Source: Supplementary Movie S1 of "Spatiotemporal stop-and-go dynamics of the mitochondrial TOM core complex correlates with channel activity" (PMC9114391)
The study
The authors purify the TOM core complex, the protein import pore of the mitochondrial outer membrane, from the fungus Neurospora crassa (His-tagged Tom22). The complex is a dimer with two Tom40 β-barrel pores. They put it into an artificial lipid membrane (droplet interface bilayer) resting on an agarose film and record ion flux and position of single molecules optically, without electrodes or applied voltage. No cells are filmed.

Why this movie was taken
It is the basic example recording, on non-modified agarose. Calcium is on one side of the membrane and the calcium-sensitive dye Fluo-8 on the other; TIRF illumination at 488 nm shows dye near the membrane. A spot is calcium passing through a complex; the protein itself is not labelled. Boxes and labels are the authors' annotations of intensity level: green SH (high; read as two pores open), yellow SI (intermediate; one open), red SL (low; both closed). Single grey-scale panel, recorded at 47.5 frames per second for about 1 min; the printed clock appears to show seconds and hundredths. Scale bar 5 µm.

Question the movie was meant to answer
What do the brightness and position of individual spots do over the recording?

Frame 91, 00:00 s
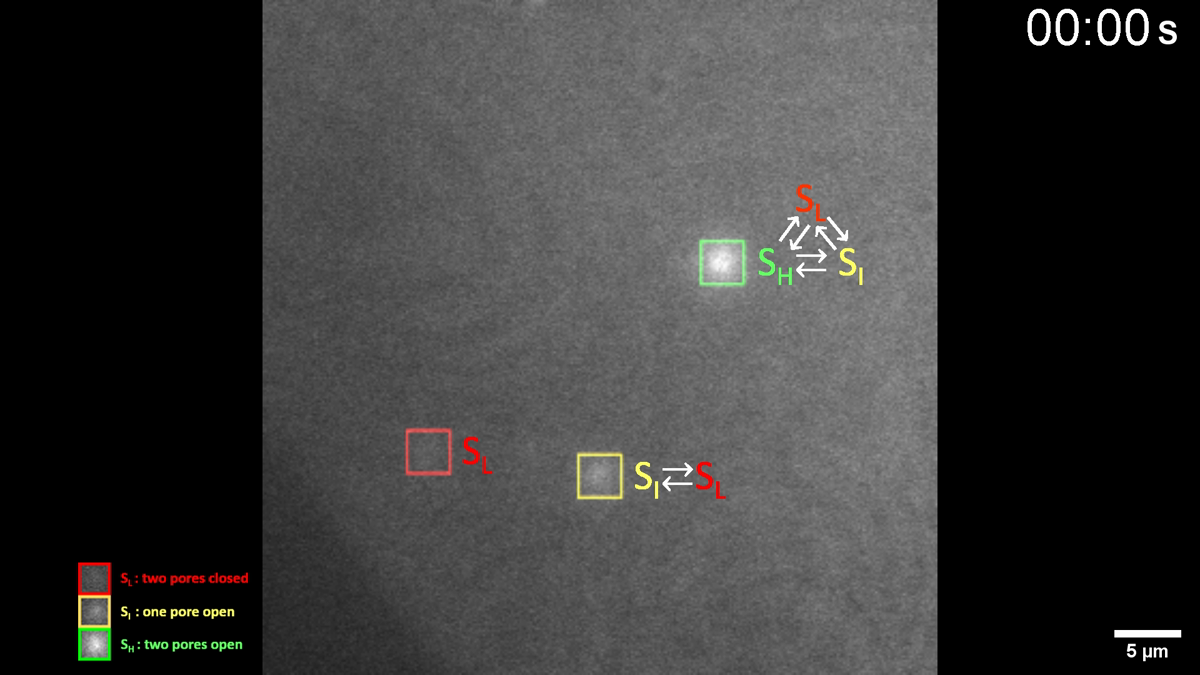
The system is a set of single TOM core complexes in an artificial lipid bilayer. In mitochondria, the two Tom40 β-barrels of each complex carry precursor proteins across the outer membrane, with Tom22 helping to receive them and hold the dimer together. Here calcium stands in as the cargo: it runs down its gradient through any open Tom40 pore, binds Fluo-8 on the far side and makes it fluoresce before the calcium-bound dye diffuses away. Brightness therefore reports flux through a complex and position reports where it sits, so the recording can test whether pores open and close without applied voltage, and whether gating goes along with movement in the membrane.

At the start, three complexes appear to pass calcium at different rates. One feeds a bright plume with a soft halo, assigned to two open pores; a second sustains a much fainter spot, read as one open pore; the third barely rises above background, read as both closed, with perhaps a small residual leak. The plume is a few micrometres wide because calcium-bound dye spreads; the protein is only nanometres across. The arrows announce switching, but one frame cannot show gating or motion, and the pore counts remain the authors' interpretation of intensity.

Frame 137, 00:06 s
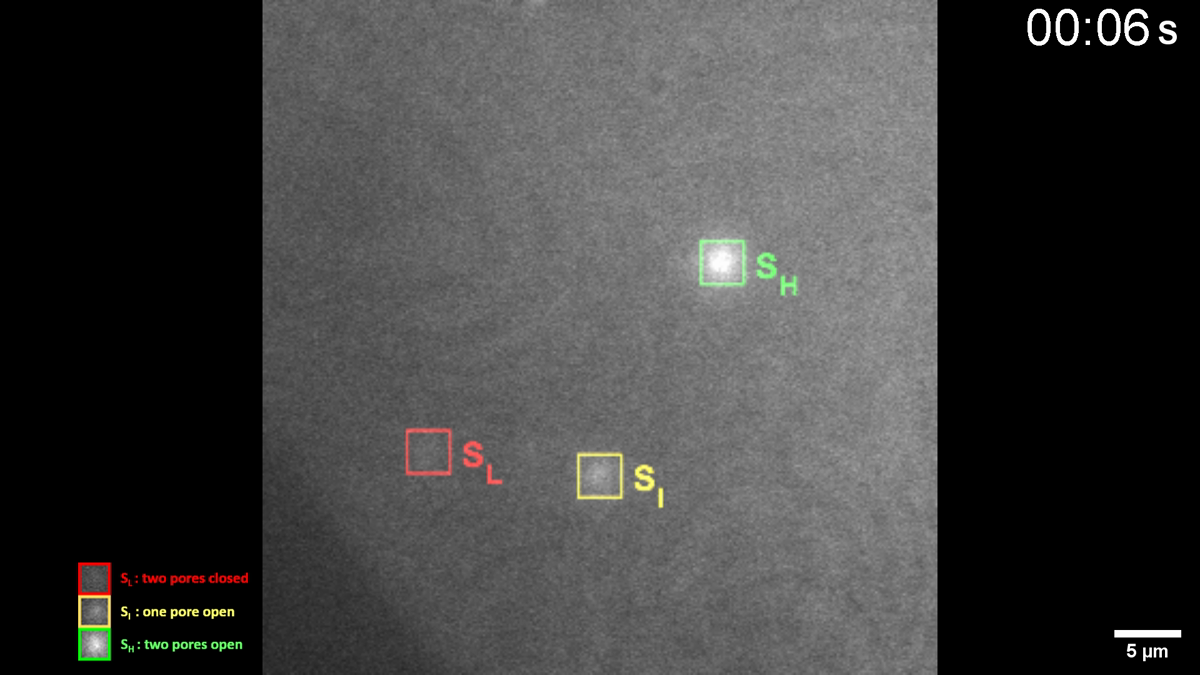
None of the three complexes changes its gating state over this interval, which is only about 0.1 s if the clock counts seconds and sixtieths. The complex assigned two open pores keeps its bright plume, the one-pore complex keeps its faint spot, and the third stays near background. The plume's centre looks slightly brighter, but that is too small to tell from frame-to-frame flicker and is not evidence of another pore opening.

The persistence is still informative. Small dye molecules diffuse about a micrometre in milliseconds, so the plume would disperse without a continuing calcium supply; the open Tom40 pores are probably conducting throughout, with the difference in flux between complexes maintained.

The spots also stay in place, but a freely diffusing membrane protein would probably wander only about half a micrometre in this time, so neither free movement nor anchoring can be judged yet. The switching arrows have gone, but they were only annotations; no transition has been seen.

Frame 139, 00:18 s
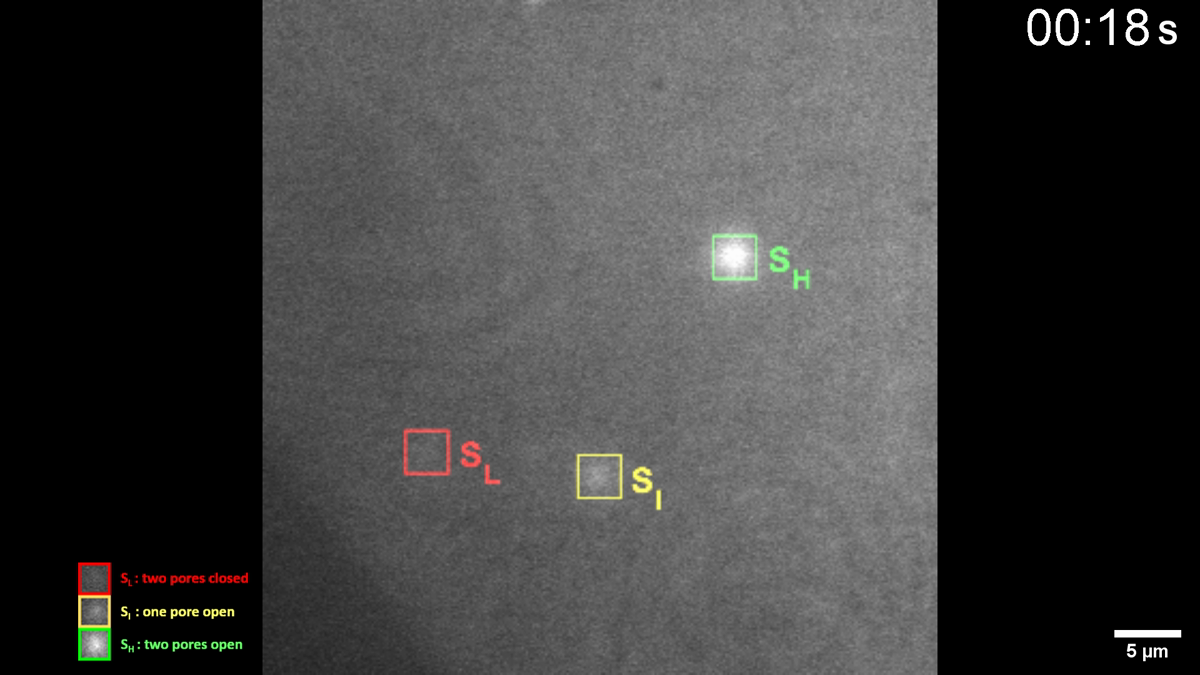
The complex assigned two open pores has moved sideways in the bilayer while still conducting. Its plume shifts by about 1 µm in roughly 0.2 s and stays bright, so calcium flux continues at the new position. The one-pore complex keeps its faint spot in place, and the position marked for the closed complex barely changes. Stage drift would carry all three together, and membrane flow would carry every complex that is not held, so the bright complex is probably moving on its own.

The likely driver is thermal diffusion within the fluid lipid. One such step gives roughly 1.3 µm²/s, plausible for a membrane protein but a very rough estimate from a single displacement.

The stillness of the one-pore complex hints that it is held, perhaps by contact with the agarose beneath, but a random walker can also end near its start. The closed complex gives too little signal to track confidently. No complex has changed flux level, so a link between gating and mobility is only a suggestion.

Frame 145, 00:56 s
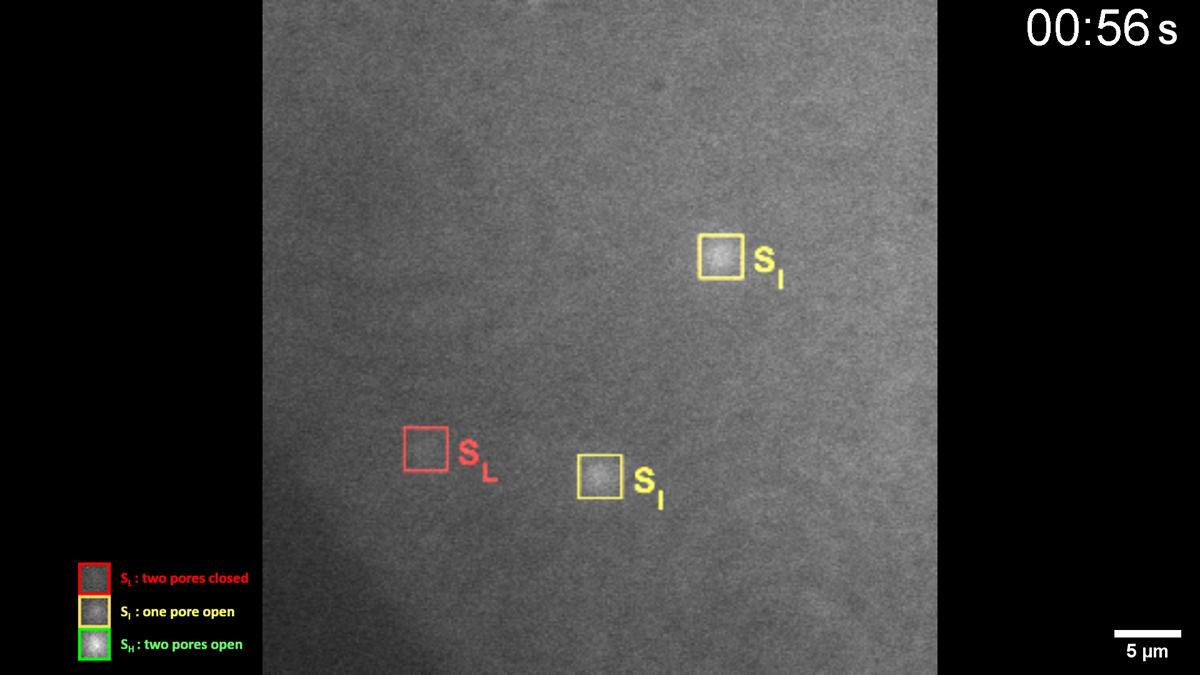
The complex assigned two open pores has switched to lower calcium flux, the first gating event seen here. Its plume stays bright as it drifts roughly 1 µm, then drops within about 0.2 s to about half its former signal, nearer to the level of the one-pore complex. Dye bleaching or a lost gradient should dim the neighbour too, but that does not fall; it even brightens by about a third at one look partway through before returning. Calcium-bound dye disperses within milliseconds, so the dimming probably tracks the supply closely.

The simplest reading is that one Tom40 pore closed while its partner kept conducting, without applied voltage. A fall by about half is what two equal pores would give if one shut, though partial closure or blockage remains possible.

Movement of about 0.7 µm preceded the drop and a smaller displacement of about 0.4 µm accompanies it, so the switch may coincide with slowing, but one step cannot show that. The one-pore complex remains in place, still compatible with a hold from the agarose; the closed one barely shifts.

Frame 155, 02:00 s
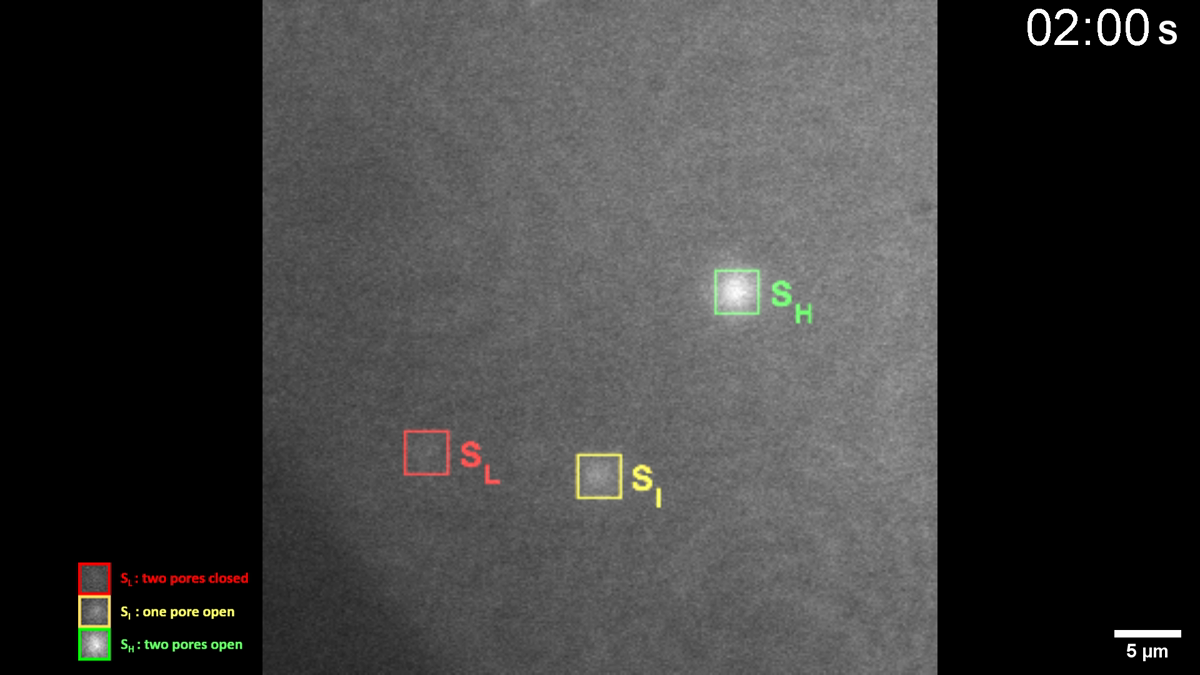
The mobile TOM core complex pauses in its lower-flux state, then returns to high flux and travels again. While faint, its spot stays within about 0.2 µm, and its flux sinks a little further; as the bright plume returns it shifts about 0.8 µm, then keeps moving, with one step of 1.5 µm in 0.2 s, ending nearly 3 µm from its previous position. The low state lasted somewhere between 0.2 and 0.6 s. The recovery argues against permanent damage, bleaching or loss of a subunit. A Tom40 pore probably closed and reopened, although a reversible blockage would look similar.

This strengthens the suggested link between gating and mobility. One possibility is that part of the complex, perhaps Tom22, briefly caught on the agarose, favouring closure until the contact gave way. Which change came first is unresolved, and a single pause could be chance.

The one-pore complex stays put at steady flux, and the closed one only jitters, so this switch is local to one molecule.

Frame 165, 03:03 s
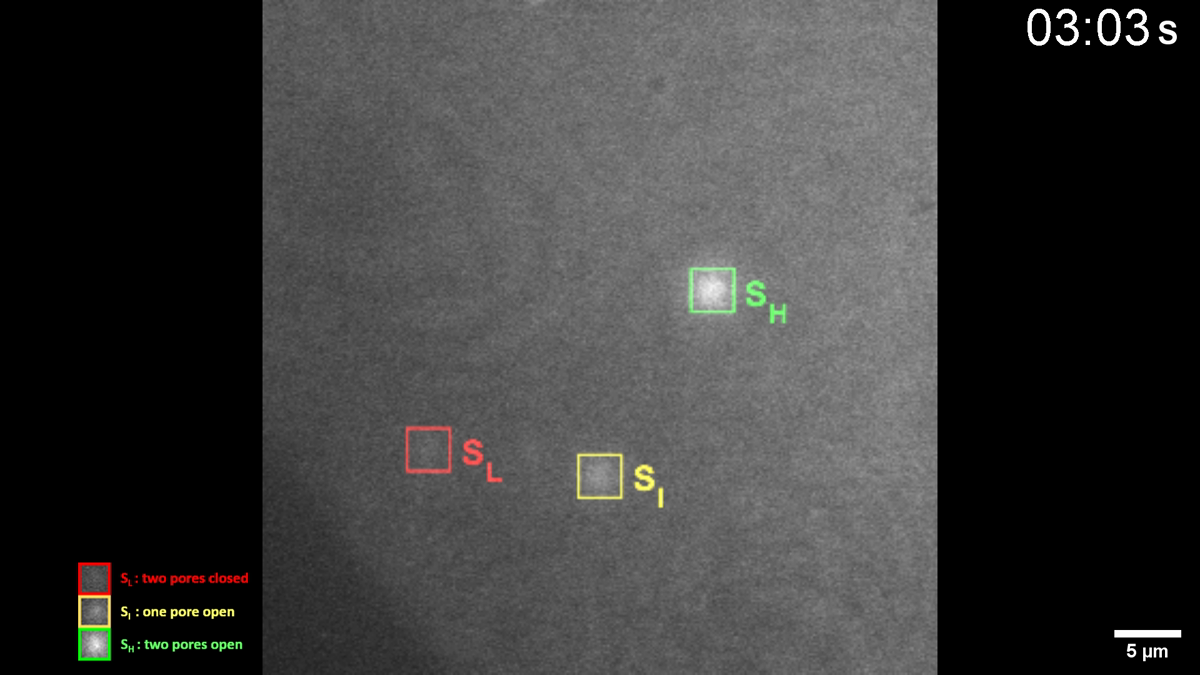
The mobile TOM core complex stays in its high-flux state and keeps diffusing, so both Tom40 pores are probably still open. Its plume remains bright through successive steps of about 0.3-1.2 µm that change direction, leaving it roughly 2 µm from its start after a longer path. Turning back along one axis fits thermal wandering better than steady flow. The plume dims by about a fifth at one look partway, well short of the fall by half seen when a pore seemed to close, and recovers at the next.

Over this interval of about 1 s, diffusion is roughly 0.8 µm²/s, plausible for a membrane protein in fluid lipid and close to the earlier rough estimate.

The one-pore complex stays within about 0.1 µm at steady, low flux, strengthening the case for a hold, probably on the agarose. The closed complex, too faint to track well, shifts only about 0.2 µm. The contrast supports high flux going with mobility, but without another switch it cannot show which causes which.

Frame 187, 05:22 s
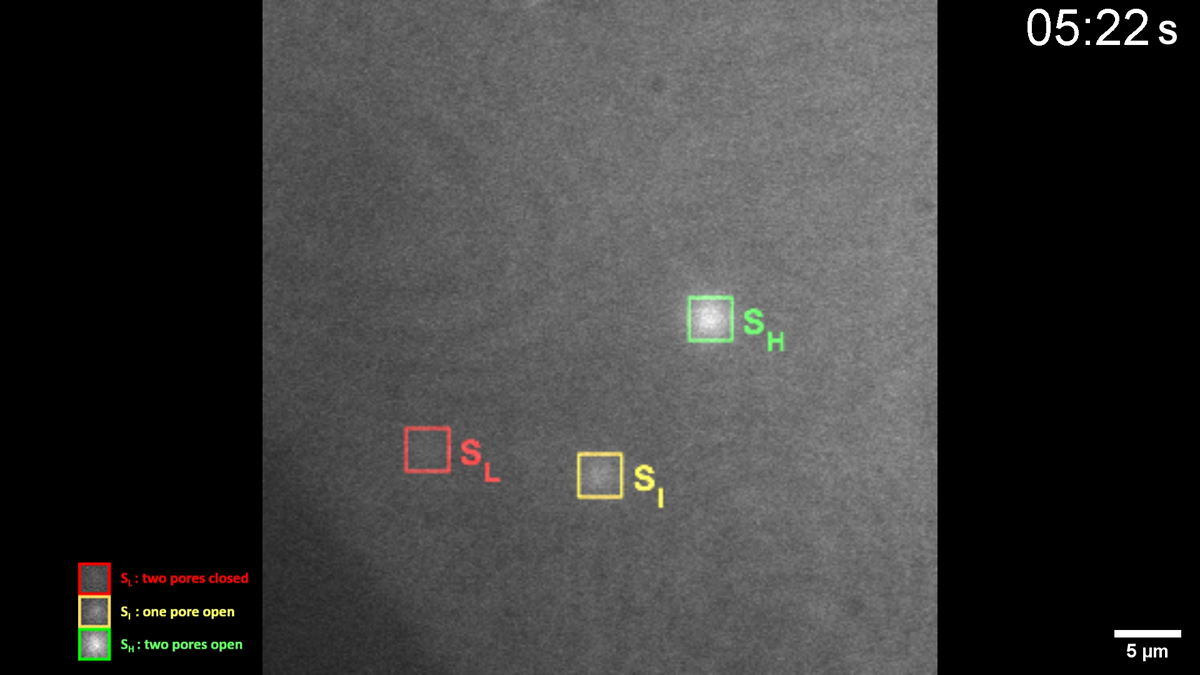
The mobile TOM core complex shows high flux at every look and keeps its mobility, so its two Tom40 pores have probably been open for most of these 2.3 s; a closure shorter than about 0.2 s could fall between looks. The plume makes steps of about 0.1-1.3 µm with sideways reversals, and ends roughly 2 µm from its previous position after a path more than twice as long, as expected of thermal wandering in fluid lipid. One nearly still step occurs at full brightness, so a brief lull alone does not mean a pore has closed. This weakens the inference from the earlier short pause, which could partly have been chance.

The one-pore complex stays within about 0.1 µm at steady flux, still consistent with being held, probably on the agarose. The closed complex remains near background, with jitter of 0.1-0.2 µm that may be localization error.

Diffusion here is roughly 0.6 µm²/s, close to the earlier estimates.

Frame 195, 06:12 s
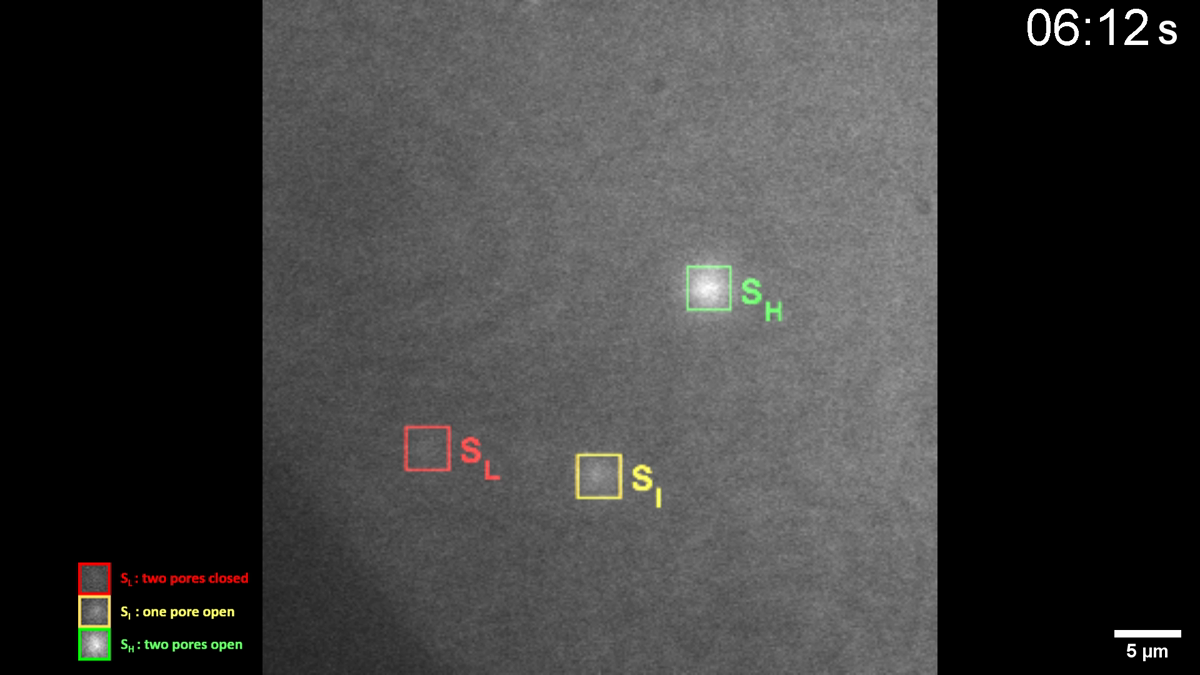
The mobile TOM core complex remains in its high-flux state and keeps wandering through the lipid, with no gating event, so both Tom40 pores are probably still open. Its plume stays bright as the complex makes a small step, partly reverses it, then takes two larger steps away from the other complexes, the last about 1.4 µm, ending roughly 2.3 µm from its previous position. The net run might look directed, but so short a run is common in thermal diffusion. A weak local lipid flow is not excluded, since complexes held on the agarose would not follow it.

The one-pore complex stays within about 0.1 µm at steady, low flux, still consistent with a hold on the agarose. The closed complex stays near background, its position too uncertain to judge. High flux and mobility persist together, but without another switch this adds no evidence about cause.

Over these 0.8 s diffusion is roughly 0.9 µm²/s, within the range seen so far.

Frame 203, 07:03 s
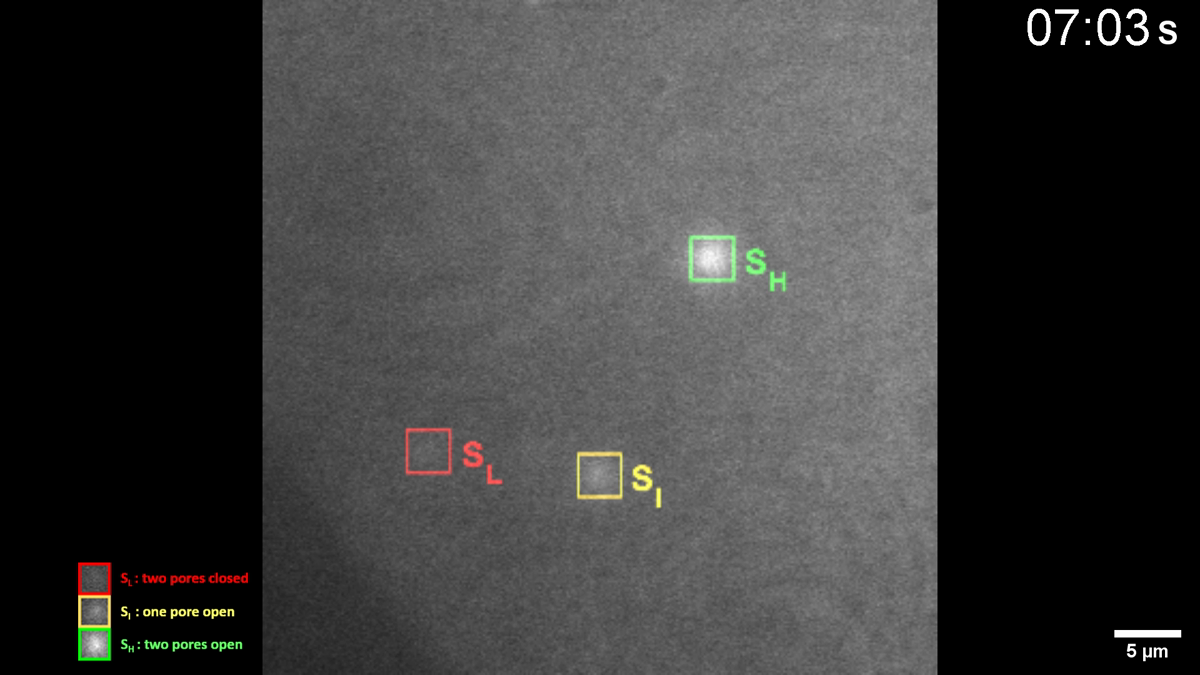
The mobile TOM core complex keeps conducting at its high level and wandering through the lipid, so both Tom40 pores are probably still open; no complex switches. Its plume stays bright, varying only within flicker, while the complex moves about 1.2 µm farther from the other two, falls back about 0.6 µm, then advances about 1.2 and 0.5 µm, ending some 2.2 µm away.

The reversal fits thermal diffusion, at roughly 1 µm²/s over about 0.85 s, but net movement away from the others has now continued for two intervals. A weak local lipid flow could still add to it, because a complex held on the agarose would not show such a flow.

The one-pore complex remains within about 0.1 µm at steady flux. The closed complex shifts about 0.2 µm, within the uncertainty of so faint a signal. Without another switch, the link between gating and mobility gains no causal evidence.

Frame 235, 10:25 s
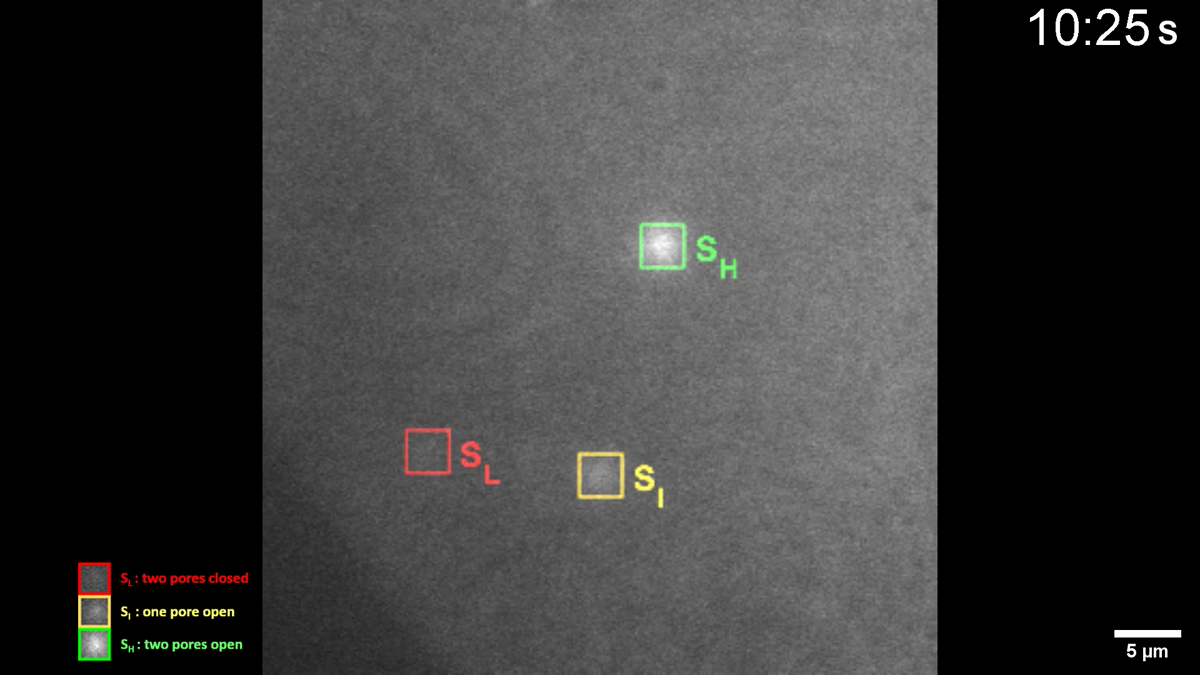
The mobile TOM core complex first stalls with slightly reduced flux, then resumes wandering; no pore is seen to switch at any look. For about 1 s, from 07:15 to 08:06, its plume is fixed to within 0.05 µm, where free diffusion would carry it about 0.8 µm between looks 0.2 s apart. That is almost certainly a hold, probably on the agarose. Flux during the stall is about 12% below its usual high level, far short of the fall by half expected if one pore shut. It then takes steps of about 0.2-1.2 µm with reversals, ending nearly 4 µm away, at roughly 0.7 µm²/s.

This is better evidence than the earlier brief lull that stopping need not close Tom40 at once. The small loss of flux may reflect strain on the pores or slight narrowing. The authors' frame-by-frame trace of this molecule also puts a momentary drop to near closure at about the end of the hold, between the looks here, so the hold may not be without effect on the pores.

The mobile complex now sits closer to the closed one, which weakens the suggestion of steady flow. The one-pore and closed complexes stay within about 0.1 µm with little change in flux, apart from one brief rise at the closed complex.

